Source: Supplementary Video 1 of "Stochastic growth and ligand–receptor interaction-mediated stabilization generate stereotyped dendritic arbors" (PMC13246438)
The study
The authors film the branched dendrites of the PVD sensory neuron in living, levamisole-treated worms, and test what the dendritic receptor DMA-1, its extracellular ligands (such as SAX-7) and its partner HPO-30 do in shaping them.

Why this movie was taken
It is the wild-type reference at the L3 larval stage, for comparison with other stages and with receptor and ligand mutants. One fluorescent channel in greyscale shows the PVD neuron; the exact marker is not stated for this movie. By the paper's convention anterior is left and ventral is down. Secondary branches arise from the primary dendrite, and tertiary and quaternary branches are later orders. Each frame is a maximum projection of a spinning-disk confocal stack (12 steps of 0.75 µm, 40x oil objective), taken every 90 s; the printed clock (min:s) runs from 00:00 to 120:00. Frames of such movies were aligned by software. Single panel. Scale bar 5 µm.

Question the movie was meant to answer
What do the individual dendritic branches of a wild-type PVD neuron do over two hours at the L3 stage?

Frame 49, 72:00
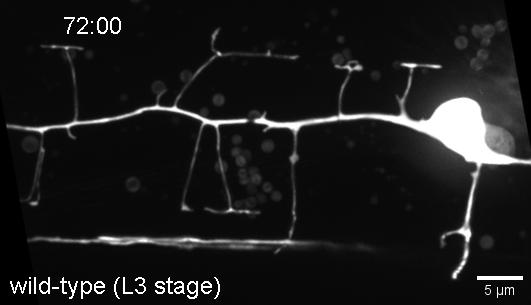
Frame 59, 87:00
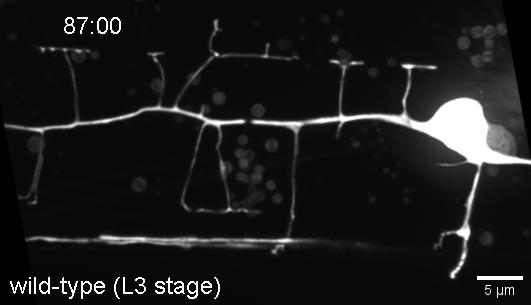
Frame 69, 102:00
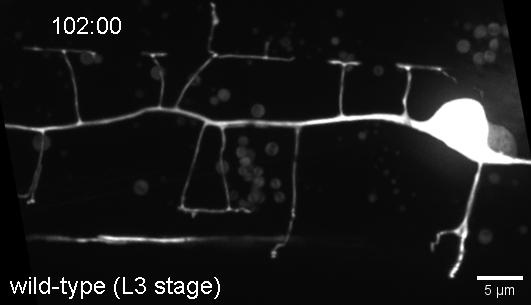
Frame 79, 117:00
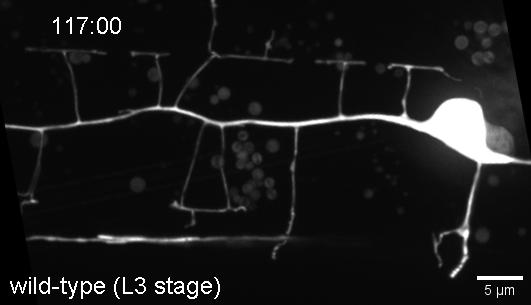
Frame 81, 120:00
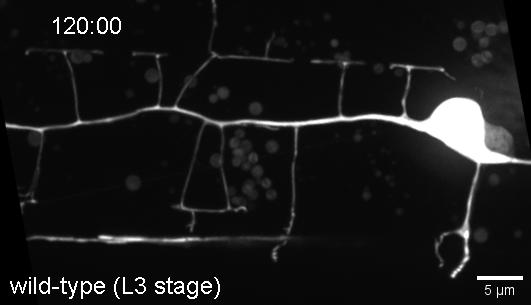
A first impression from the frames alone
The meeting point of two sister branches becomes the site of a new outgrowth. The last visible gap (frame 60) lies just posterior to the sprout's corner. A bright spot sits there at frame 62, a ventral bud occupies nearly the same place by frame 65, and it lengthens to the end. Textbook self-avoidance predicts withdrawal at this point, not growth. Contact or fusion may create a local actin or membrane hotspot. Alternatively, one tip slid past the other and turned ventrally, so the bud is a deflected original tip. Either outcome is an uncommon response to sister contact.

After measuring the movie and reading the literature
New branch sprouts where two sister branches meet
In one growing worm sensory neuron, two branches of the same cell met and stayed joined, and a side branch grew at the joint; this followed one of four contacts seen, and similar buds arose on arms touching nothing, so whether contact caused it is untested.

What could not be tested comes first: no z-slices, no second colour and only a handful of encounters are available, so neither cause nor fusion can be decided.

What is seen, once (n = 1 joint, one neuron): two ventral sister branches approach along the tertiary line, nearly touch at frame 52, part, close at 58, reopen at 59-60 and stay joined from 61 for 30 min. The gap is at x=191-195, a swelling sits at 195 to 194 in frames 61-64, and a ventral bud appears in frame 65 at 192.7, all within about 0.3 µm (scale). The bud falters, then reaches 2.3 µm. The reader's observation holds.

The counts do not carry the causal reading. Of four visible sister contacts in this movie, one had a side bud: not the bridge at frames 15-16, not the first closure at 58, not the left-hand crossing from about frame 35. Two of those four are the same pair at one site. Conversely, two of three recognised arm buds arose on arms touching nothing, one after a matching swelling. Contact is neither necessary nor sufficient.

Some measurements count against calling it mere chance. From arm length and time, only 0.005-0.018 buds would be expected this near in place and time, though the site was picked afterwards. Swellings cluster at growing tips, so a meeting of tips is not a random place; I infer that this explains the match. Signal tests for one tip sliding past the other conflict: the ratio rises against the sprout stalk but not against the foot stalk. A deflected tip therefore remains a serious rival.

Literature makes each step familiar. Actin-rich swellings precede PVD branches (PMC8290545). Tertiary tips typically turn at a right angle after self-avoidance (PMC6605669). One kpc-1 model covers both branching and sibling contacts (PMC11333003), and unresolved contacts are studied after KNL-1 loss (PMC11613958). The source paper counts branches in Extended Data Fig. 1 and Fig. 2, where contact means contact with SAX-7; sister contacts were not found in the text searched.

Four other movies gave no clear repeat on sampled frames, a weak negative because few or no comparable joints could be scored. What remains new is narrow: one wild-type joint that lasted, with one branch standing on it. Scoring many encounters in raw stacks, against buds at non-contacting tips, would decide whether contact matters.

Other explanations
1) Deflected or sliding tip turned ventrally, about 25%. For: right-angle turns of tertiary tips after self-avoidance are typical (PMC6605669); the swelling drifts anteriorly; the left pair did cross past each other; sprout arm signal divided by sprout stalk rises from about 2.0 (53-60) to 2.9 (65-70). Against: the same arm divided by the foot stalk does not rise (2.10, 1.72, 1.94, 2.22), and raw arm signal is flat (346, 305, 353, 334). Long overlap is thus undecided, short overlap not excluded. 2) Contact or fusion induces outgrowth, about 12%. For: place, timing, low chance expectation. Against: 1 of 4 contacts; swelling and bud without contact. Fusion was not tested. 3) Process at another depth projected onto the joint, about 3%; the base stays put for 17 frames but z-slices are unavailable.

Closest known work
Nearest, opened: PMC8290545: in L3 wild-type PVD, actin-rich swellings precede new branches by 1-2 min. Same: swelling then bud; differs: no sister meeting point in passages read. PMC6605669, opened: tertiary arms touch then retract, overlaps under 5% in mature wild type, tips typically turn at a right angle to make a quaternary. Same: growth from a contact zone; differs: here the arms stay joined. PMC11333003, opened: kpc-1 mRNA at branching points and retracted sibling contacts, one model for branching and retraction; no filmed bud at a lasting joint in passages read. PMC11613958, opened: loss of KNL-1 leaves more unresolved tertiary contacts and more quaternary branches; not wild type and no bud-at-joint in passages read. PMC4169376 abstract only. Left as new: one filmed wild-type case of a bud standing on a sister joint lasting 30 min or more.

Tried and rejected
Artefact: no duplicates, no saturation, focus step five frames too early. Contact as necessary: rejected by unjoined-arm buds. Contact as sufficient: rejected by contacts without buds. Doubled signal from sliding: conflicting, depends on the stalk used to normalise. Pure uniform chance: disfavoured, 0.005-0.018 expected, post hoc. Near approaches at frames 20 and 52 were left out of the contact count because a gap remained or touching was doubtful.

